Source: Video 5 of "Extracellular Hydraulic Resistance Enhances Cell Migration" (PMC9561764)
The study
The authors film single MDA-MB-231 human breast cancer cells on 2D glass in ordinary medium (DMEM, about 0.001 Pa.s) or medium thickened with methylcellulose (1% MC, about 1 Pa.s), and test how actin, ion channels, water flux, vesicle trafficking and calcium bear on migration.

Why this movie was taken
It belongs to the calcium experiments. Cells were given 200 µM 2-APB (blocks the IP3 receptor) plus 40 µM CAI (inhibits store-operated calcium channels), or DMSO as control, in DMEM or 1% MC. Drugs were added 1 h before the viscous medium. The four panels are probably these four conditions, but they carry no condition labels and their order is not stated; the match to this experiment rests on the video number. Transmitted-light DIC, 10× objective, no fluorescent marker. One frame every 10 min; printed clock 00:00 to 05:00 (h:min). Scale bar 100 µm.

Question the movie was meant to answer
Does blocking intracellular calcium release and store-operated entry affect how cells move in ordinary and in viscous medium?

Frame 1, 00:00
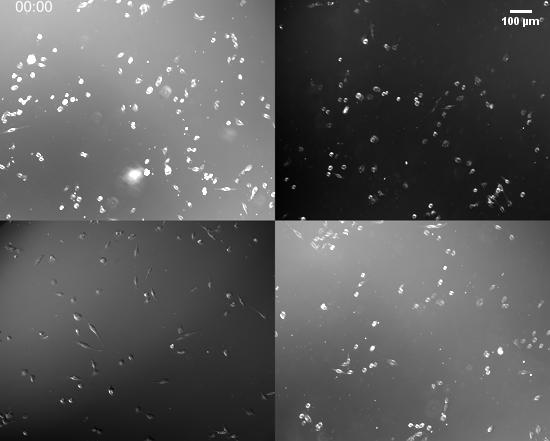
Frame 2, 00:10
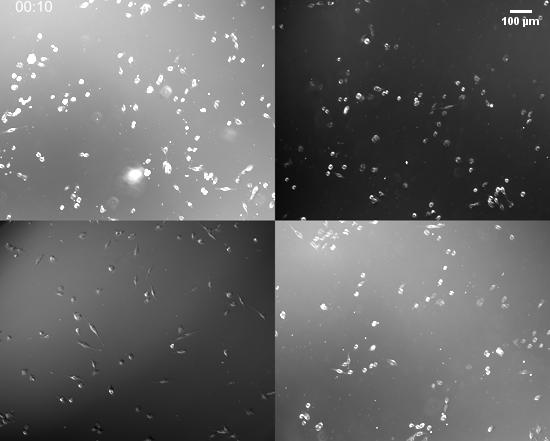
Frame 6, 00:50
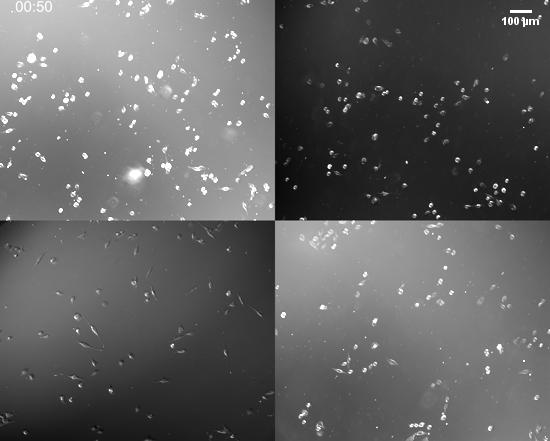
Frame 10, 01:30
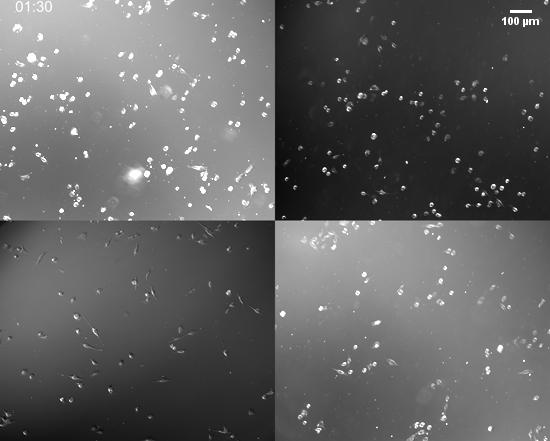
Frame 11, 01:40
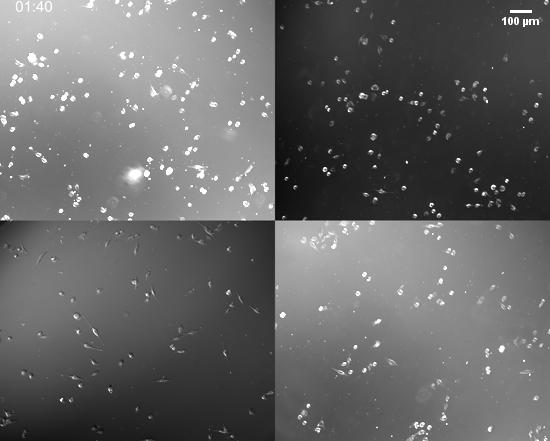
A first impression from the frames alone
Cell shape argues against the row labels inferred from speed. Seen: upper-left cells stay mostly rounded or compact for five hours, while lower-left cells are sparser and many are spread spindles. Known: spread spindles are the usual form of untreated MDA-MB-231 on a rigid substrate. Inference: if upper-left is DMSO in ordinary medium, as the speed argument suggests, the vehicle cells look less spread than the supposedly drugged ones. Either the rows are reversed, the panels are arranged differently, the drugs favour elongation by weakening contraction or rear release, or density, focus and time since plating differ. Reversed rows would flip the conclusion about calcium, so this conflict matters most for reading the movie.

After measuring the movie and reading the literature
Cell shape does not overturn the panel order
One unlabelled panel of cancer cells does hold more elongated cells than the panel above it, but the paper's own movie legend, backed by the speeds we measured, points to the upper row being untreated, so shape gives no good reason to swap the rows.

Two things could not be tested. The movie carries no A or B letters, so that set A is the upper row is an inference. And with one field per condition, the cause of any shape difference stays open.

The first reader saw rounder cells in the upper-left than in the lower-left and feared swapped rows, which would flip the calcium conclusion. The difference is in the pixels, but smaller than described. Tracks that stay elongated number 1 of 102 upper-left and 9 of 70 lower-left (p=0.0015); among isolated cells, at a looser cut, 3 of 46 and 14 of 46 (p=0.006). Most cells in both panels are compact, and median aspect ratio does not differ (p=0.16). The upper-left is saturated and rich in debris. Imitating saturation did not remove the gap, but changing the outline threshold shrank it.

The inference is not supported. The supplement states that SM5A is DMEM DMSO left and 1% MC DMSO right, and SM5B the same media with 2-APB plus CAI. Speed supports A on top: 24.3 and 29.9 µm/h above, 13.2 and 14.0 below. In the bottom panels 51 of 70 and 65 of 86 tracks fall below the median of labelled DMEM fields; in the top panels only 32 of 102 and 21 of 92 do. A drug-slowed lower row matches Figures 5H and S5L.

Several measurements pull the other way. Over 60 minutes, isolated left-column cells do not differ (6.0 against 4.5 µm, p=0.13). Upper-left and upper-right do not differ in mean speed once crowded cells are dropped (p=0.33), and the upper-right is slower than labelled 1% MC controls. The movie does not show the published viscosity effect within the drugged row (p=0.57). Slow speed is not a universal mark of drug either: the Rab7-inhibited DMEM field keeps control speed.

The reader's premise is weak as well. In three labelled vehicle or untreated DMEM fields, 2 of 30, 8 of 33 and 2 of 27 isolated cells are elongated. The upper-left, 3 of 46, does not differ from their pool (p=0.39). It is the lower-left that is unusual (p=0.02). Plating time could not be matched.

A drug effect on shape is possible. The right column leans the same way (16 of 86 against 5 of 92), but not significantly in isolated cells (5 of 40 against 3 of 54). Published Orai3 silencing rounds these cells, while STIM1 or Orai1 loss slows them and enlarges adhesions. I judge the labelling conflict largely answered by the source, and the shape gap most likely field variation plus imaging.

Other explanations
1) Rows reversed (bottom = DMSO): about 5%. FOR: LL spindles; no A/B letters; the left-column speed gap vanishes at 60 min. AGAINST: drugs would have to speed cells up (24.3 and 29.9 vs 13.2 and 14.0 µm/h), and 1% MC would do nothing in vehicle (LL vs LR p=0.57), unlike Fig 5H, S5L and the 3 labelled control pairs (SM1, SM3A, SM4A: 20.1/32.7, 18.6/48.8, 21.3/32.0). 
2) Transposed or scrambled panels: about 2%. AGAINST: contradicts the written left/right legend. 
3) 2-APB+CAI favours elongation, as a contributor: about 30%. FOR: LL exceeds labelled fields; the right column leans the same way (LR 16/86 vs UR 5/92, p=0.009). AGAINST: right column not significant in isolated cells (5/40 vs 3/54, p=0.28); one field each; elongated cells are not the slowest within LL (rho 0.29). Tail release and contraction: untested. 
4) Slow cells keep one shape, so a track median scores higher: partial. AGAINST: per-frame fractions differ too (14.6% vs 8.5%); slow SM3B right has only 1/40 elongated. 
5) Saturation alone: unlikely, clipping did not remove the gap. 
6) Time since plating: cannot be tested.

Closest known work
Nearest: PMC9561764 (the source, opened): same movie, panel conditions given; what is left unreported is the shape difference, which has no replicate. PMC8700618 (opened, passages): Orai3 silencing rounds MDA-MB-231 (circularity 0.49 to 0.75), calcium-independent; 50 µM 2-APB did not affect control-cell speed. Same cell line; different tool and dose; no support for drug-induced elongation. PMC8158756 (review, opened, passages): STIM1 or Orai1 knockdown slows MDA-MB-231 and enlarges focal adhesions; agrees with slow drugged cells; no elongation claim in the passages read. PMC9646524 (opened, passages): 100 µM 2-APB did not inhibit motility at raised viscosity; lower viscosity, no CAI; does not agree with a strong 2-APB effect. PMC7460636 (search result only): 2-APB derivatives inhibit store-operated entry in MDA-MB-231.

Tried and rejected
Frame-to-frame correlation as a speed proxy: UR loses correlation fastest, but texture matters; replaced by tracking. Shuffled crop gallery: UL is recognisable by its saturation, so blind scoring was dropped. First segmentation included debris; replaced by size and isolation filters. SM2 (opened, not viewed) and SM6 (calcium signal) are unsuitable. Attempt to reduce jitter with mean squared displacement (60 minus 10 min, isolated cells): UL 64, LL 26, UR 146, LR 20 µm2; labelled DMEM fields 41-135, which overlap UL, with LL below them. Not a universal drug effect: the labelled Rab7-inhibitor field in DMEM is not slower than its DMSO control by this tracker (22.5 vs 21.3 µm/h), so slow speed marks drug in SM3 and SM5 but not in SM4.

